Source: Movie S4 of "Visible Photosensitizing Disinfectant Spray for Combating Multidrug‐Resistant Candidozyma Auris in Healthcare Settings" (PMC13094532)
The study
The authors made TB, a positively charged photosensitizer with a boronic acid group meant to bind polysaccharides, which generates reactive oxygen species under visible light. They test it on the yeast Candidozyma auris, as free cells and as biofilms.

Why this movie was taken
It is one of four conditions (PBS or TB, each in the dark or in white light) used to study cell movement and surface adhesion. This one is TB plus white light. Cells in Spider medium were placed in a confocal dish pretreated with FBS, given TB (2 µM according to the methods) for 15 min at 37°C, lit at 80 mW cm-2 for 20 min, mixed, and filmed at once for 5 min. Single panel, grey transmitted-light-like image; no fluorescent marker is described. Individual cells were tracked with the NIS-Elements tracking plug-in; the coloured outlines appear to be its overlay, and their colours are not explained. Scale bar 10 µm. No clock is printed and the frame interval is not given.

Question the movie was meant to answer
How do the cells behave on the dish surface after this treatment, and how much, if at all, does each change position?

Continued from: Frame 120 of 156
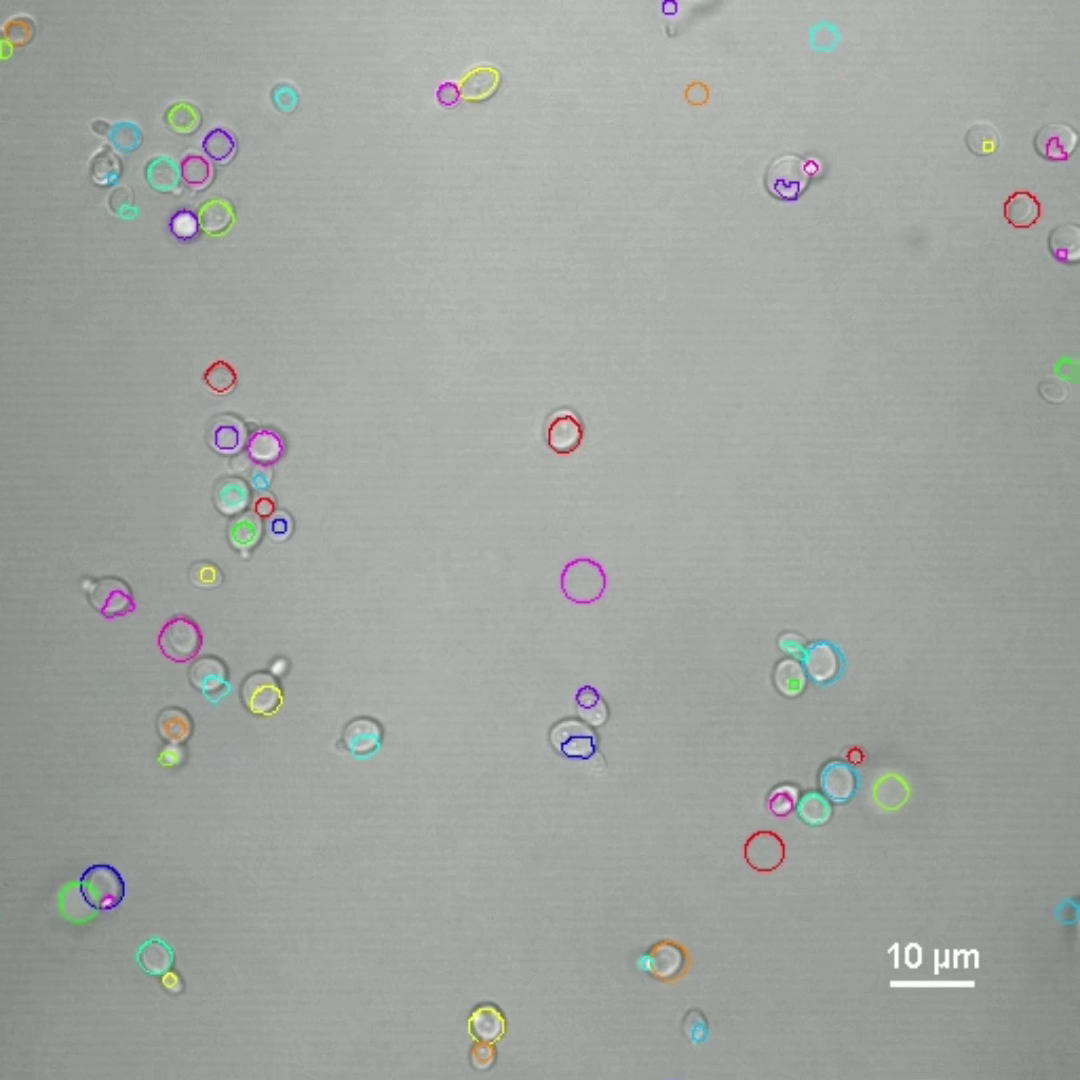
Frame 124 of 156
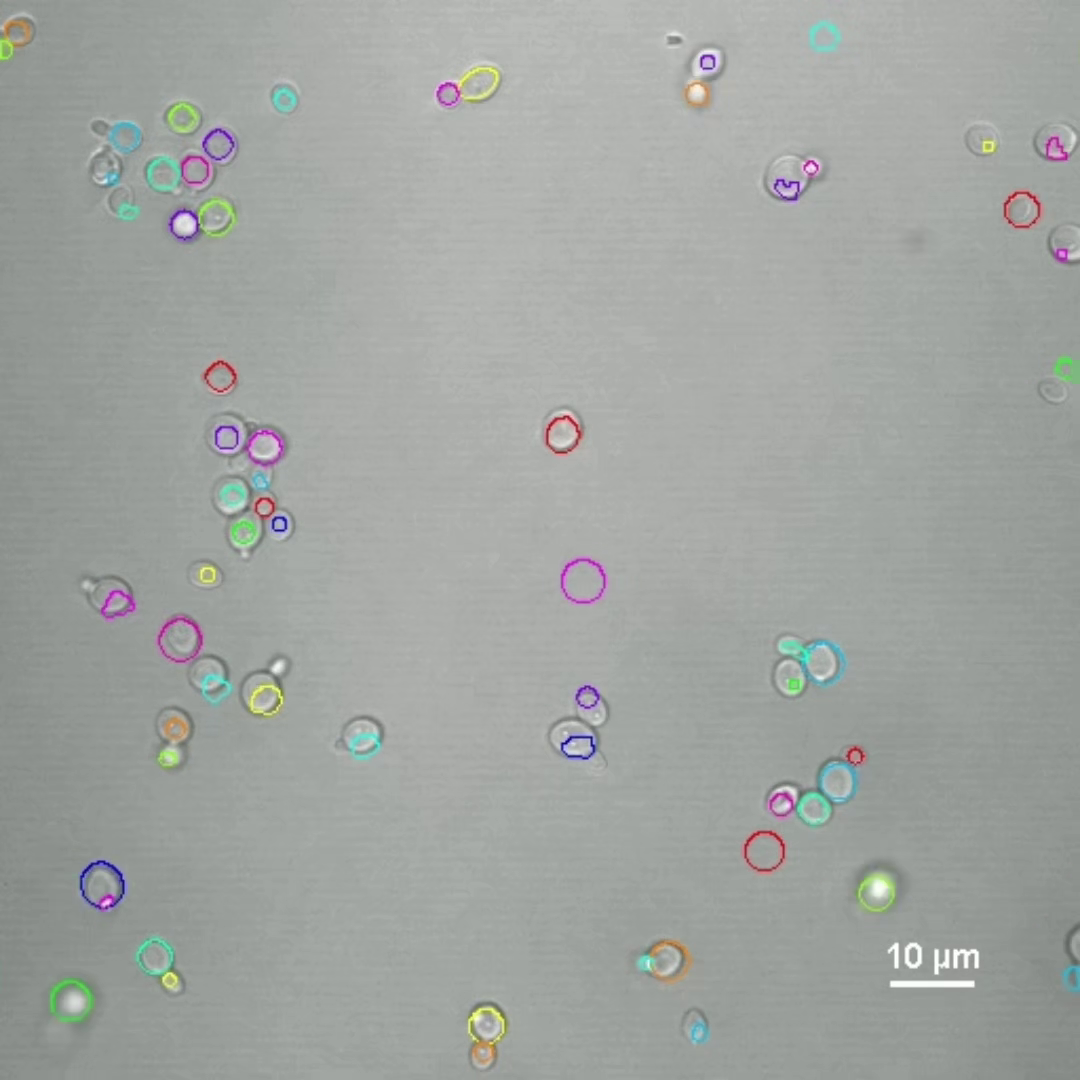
The current keeps carrying the unattached yeast, while the surface layer resists it. In one update, the pale cell beside the lower chain and the blurred cell over the single corner yeast each travel about 12 µm in almost the same direction. If an update lasts roughly eight seconds, this far exceeds the couple of micrometres that Brownian motion should give, and the shared direction points to flow. Both cells brighten, as earlier settlers did before sharpening, so they are probably sinking too. The corner cell leaves its neighbour without being caught, confirming that the overlap was only in projection.

A budded or joined pair also comes in from the upper edge along broadly that direction; the small dark speck near it is too small for a yeast cell and is probably debris. A cell reappears at the right-hand edge a few micrometres farther along, probably the blurred one that had slid almost out of the field.

Settled singles and groups do not follow. A free cell touching the glass should creep along in such a flow and also wander by Brownian motion, so these are held. That fits residual adhesion after TB and light, but does not say whether it is weaker than in untreated cells.

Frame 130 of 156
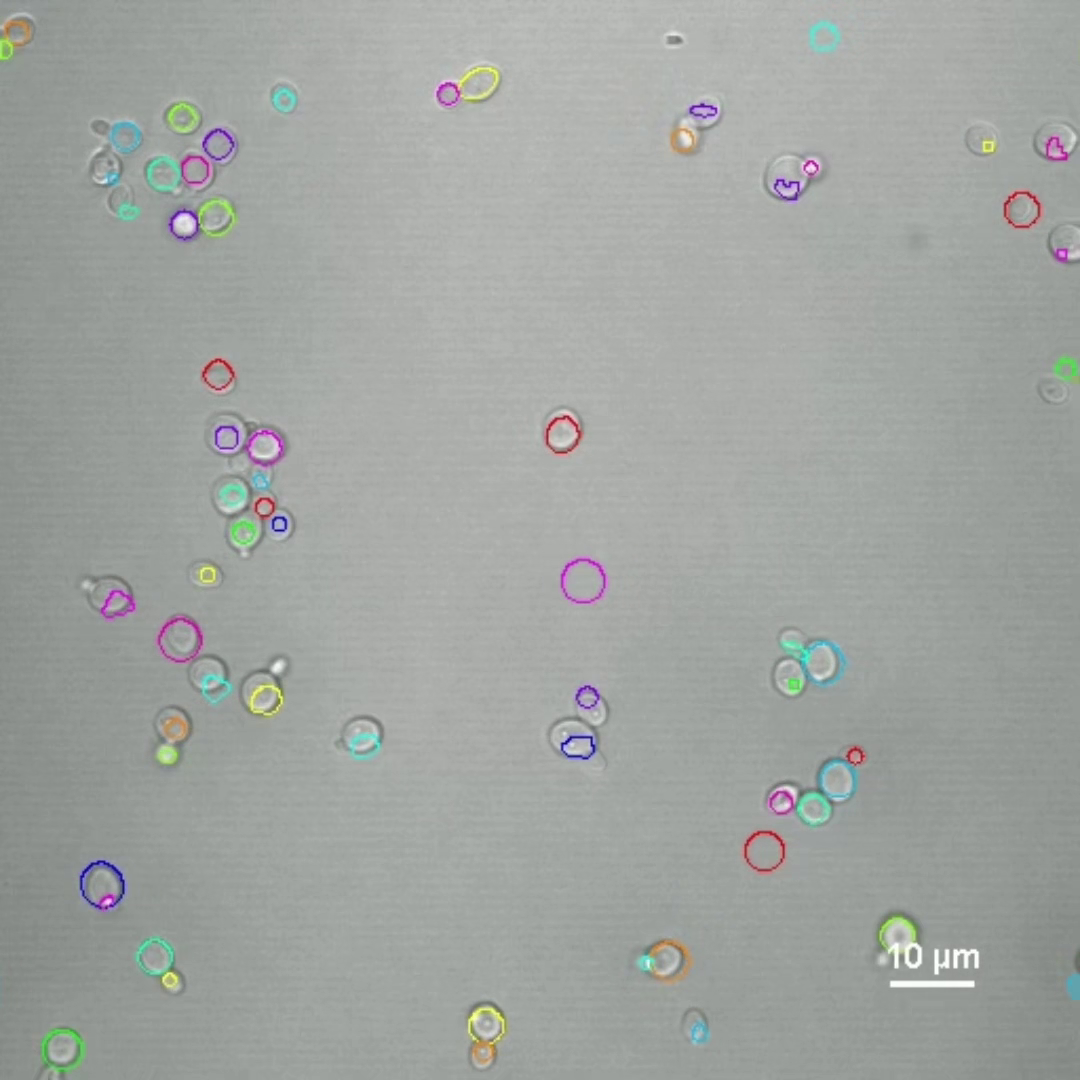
The same current still carries the unattached yeast, but they slow as they sink. In one update, the two cells that had each travelled about 12 µm move only about 6 µm in broadly the same direction. Both lose their bright blur and gain wall outlines, and each now shows a small body at its edge, probably a bud. The joined pair from the upper edge covers a similar distance while turning slightly, its members still close together, so it is being carried as one unit. The matching steps strengthen the flow explanation. Fluid moves more slowly close to a stationary surface, so sinking toward the glass could account for the slowing, though the current itself may be fading.

None of these cells is yet shown to attach. In the three-cell group, the small member shifts by less than 1 µm and looks rounder and fainter, probably tilting again. The other settled cells hold position, and none visibly detaches.

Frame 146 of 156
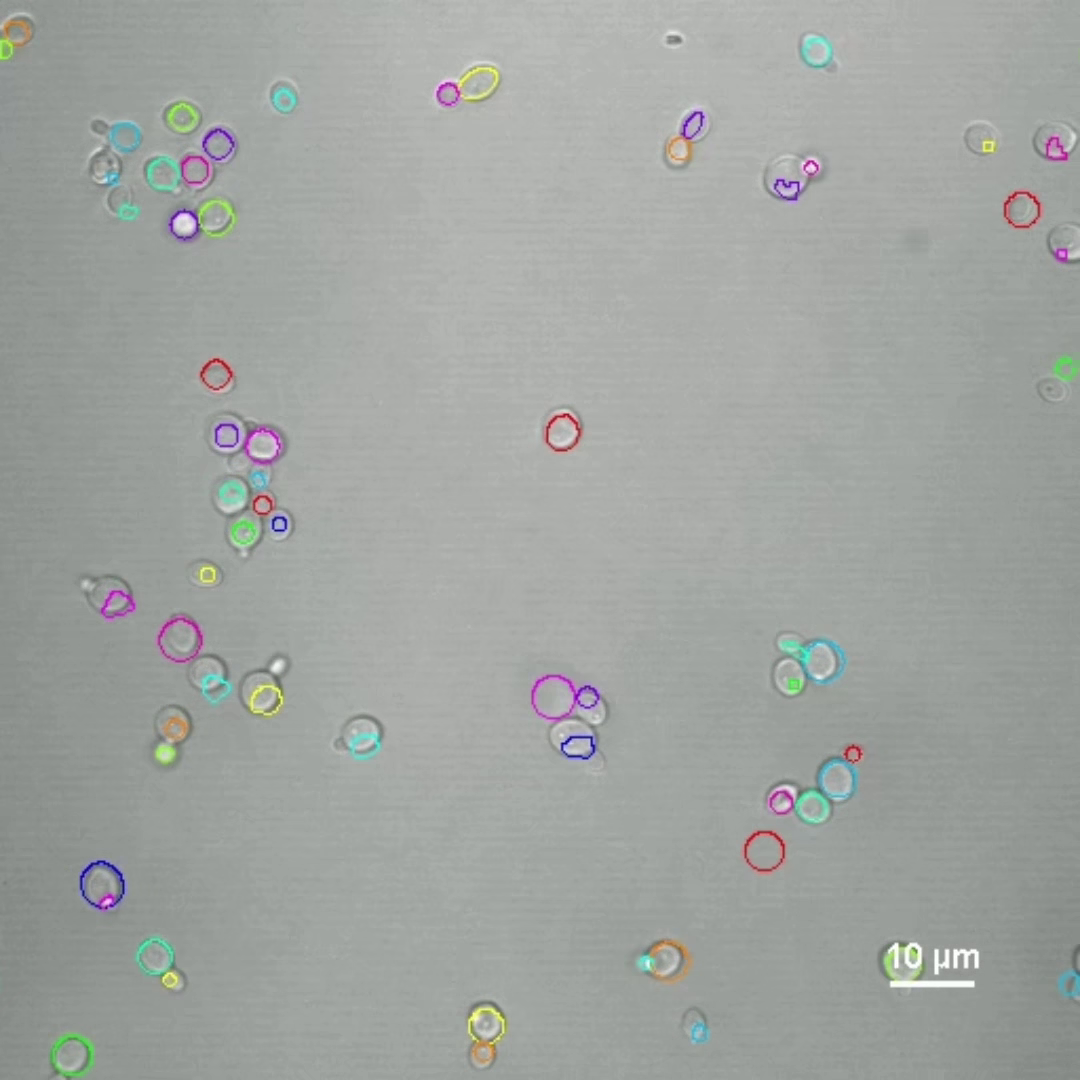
The yeast that the current swept along are coming to rest near the glass, while the current itself still runs above them. The two fast travellers slow sharply. One, near the scale bar, moves about 2 µm, then roughly 1 µm, and then nearly holds. The other, in the lower corner, makes one step of about 1.5 µm and stays, its bud only just in view. The joined pair turns and shifts about 2 µm, then barely moves, so it is probably caught too. A new bright, defocused yeast near the upper edge sharpens and reveals a probable bud while moving only about 2 µm.

Over the same updates, a very faint, far-out-of-focus shadow crosses the open middle of the field. It moves about 25–30 µm and then about 15 µm per update, the same way as the earlier travellers, and becomes a hazy cell over the large central budded cell. It is probably another yeast descending from faster layers. Cells thus lose speed as they sink while one higher up is still swept along, which favours nearness to the stationary glass over a dying current as the cause of the slowing.

Long-settled cells keep their places, apart from slight drift and another small tilt in the three-cell group. Stopping is not proof of firm adhesion, but no settled cell detaches.

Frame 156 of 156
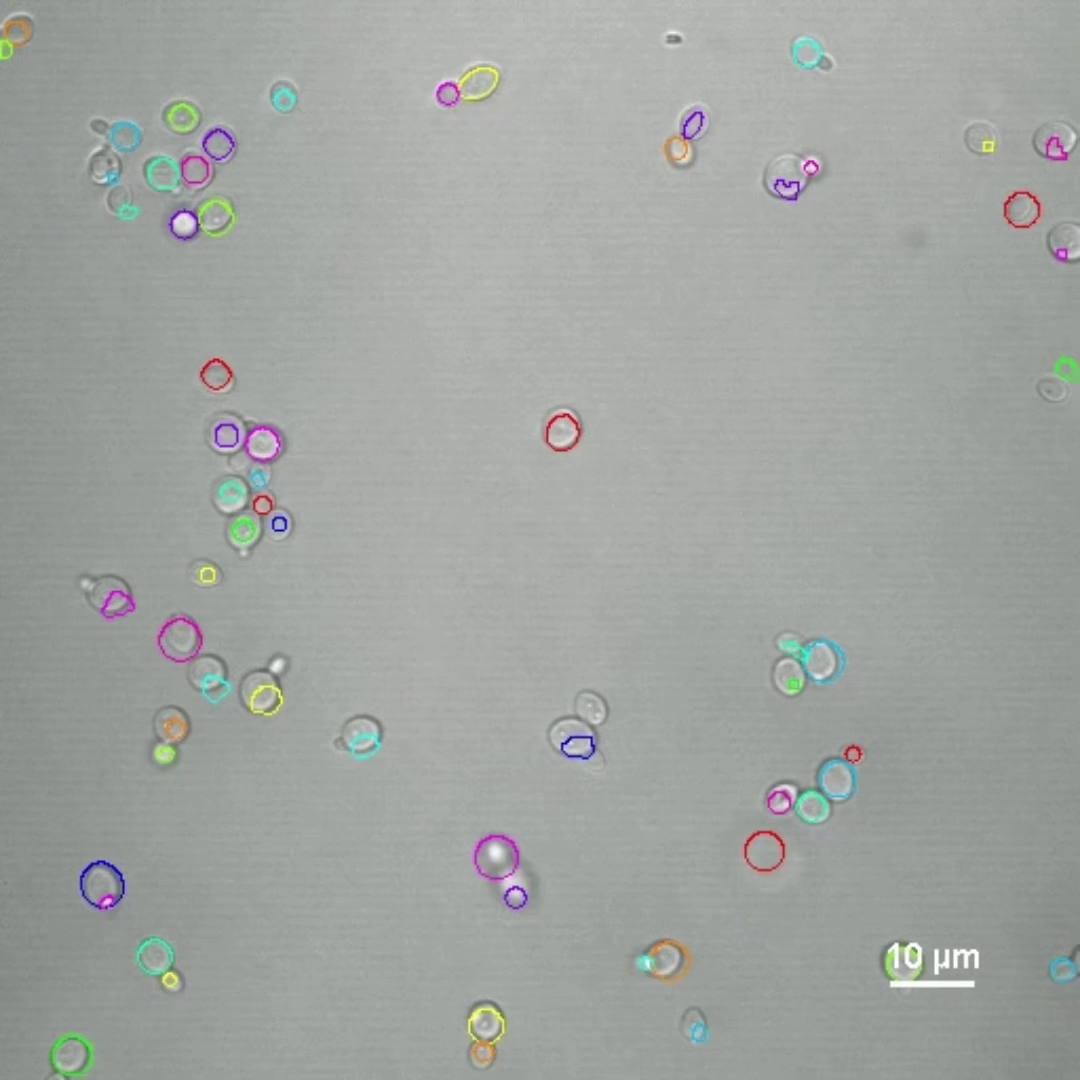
The current still moves yeast that are higher in the medium. The hazy cell that had drifted over the large central budded cell goes on past it by about 12–14 µm, then brightens about 10 µm farther along at the next update, the way the earlier fast travellers went. A smaller bright body stays beside it, probably a bud. Its steps are too large for Brownian motion alone and shrink as it comes into focus, so sinking into slow fluid near the glass explains the slowing. Another faint haze moves roughly 20 µm the same way to reach the lower chain and is probably one more cell descending.

The recent arrival near the upper edge shifts about 1 µm as its bud swings clear, so it is lightly restrained at most. Settled singles and groups keep their places.

The recording ends with two populations: settled yeast that mostly jiggle or tilt, and suspended yeast that drift, sink and often stop. No visible detachment means TB and light did not abolish attachment; weaker adhesion or lost viability needs the other three conditions and a viability test.

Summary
*C. auris* has no motility machinery, so the dish sorts cells passively: gravity, Brownian motion and flow move suspended yeast, while contacts with serum-coated glass or neighbours hold settled ones. Times assume that 156 frames span five minutes; each image is then held for about eight seconds.

Treatment was already over at frame 1, when most cells in view lay in or near the surface plane. From about 6 s to the end, roughly twenty suspended yeast sank into view, sharpened and often stopped beside the residents. Many proved to be budded or joined pairs that turned on landing.

A slow current carried them. Early arrivals (frames 9–90) drifted about 3–8 µm per image in a broadly shared direction while still faint and high. From about frame 104 (3 min 20 s) the highest cells slid 13–20 µm or more per image, and each slowed to a few micrometres as it came into focus (frames 120–146). The flow was still running at frame 156. Residents held through it, sharing only a slow displacement of about 1.6 µm over the movie, probably stage drift. None visibly detached or burst.

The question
Initially settled singles, pairs and clusters keep their places: 19 tracked residents stay within about 0.3 µm of the shared drift. Late settlers tilt or pivot by 1–3 µm. Suspended cells move several to more than 10 µm per image, and many then stop (frames 12–60, 124–146). Attachment therefore survives TB plus light in many cells.

The companion movies add a contrast. With PBS in the dark, TB in the dark, or PBS in light, roughly 40 cells or groups are on the surface from the start, their number hardly changes, and at most one or two cells arrive. Here about 16 are present early and about 29 at the end. Settled cells in those movies are about as still, and small buds swing there too. The visible difference is thus a larger suspended fraction, not looser residents. That fits weakened initial adhesion, but one field per condition cannot exclude a shorter wait after mixing or a different cell density. Staying put does not show life, empty tracking rings make ring positions unreliable, and the frame interval is unknown.

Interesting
First, the suspended cells are the feature that sets TB plus light apart. Oxidized walls may have failed to hold after mixing, or filming may simply have begun before settling was complete. I am confident of the contrast between the four movies, unsure of its cause. Replicate fields at a fixed delay after mixing, followed by stepwise shear, with untreated and adhesin-mutant (Scf1, Als4112) cells, would separate these.

Second, the smaller body of a pair that lands at the upper cluster swings around its partner by frame 12, then stays bright to the end. A single wall contact or unseparated septum may prop it above the focal plane, or its cytoplasm may be optically altered by damage. The pivot is fairly clear, the cause uncertain. Z-stacks with a viability dye and wall stain would tell.

Third, budded or joined pairs tumble and ride the current without separating. Their connection may withstand oxidation better than expected, or the shear may be too gentle to test it. I am moderately sure they are joined. Septum staining, followed by sonication of treated and control cells, would test this.

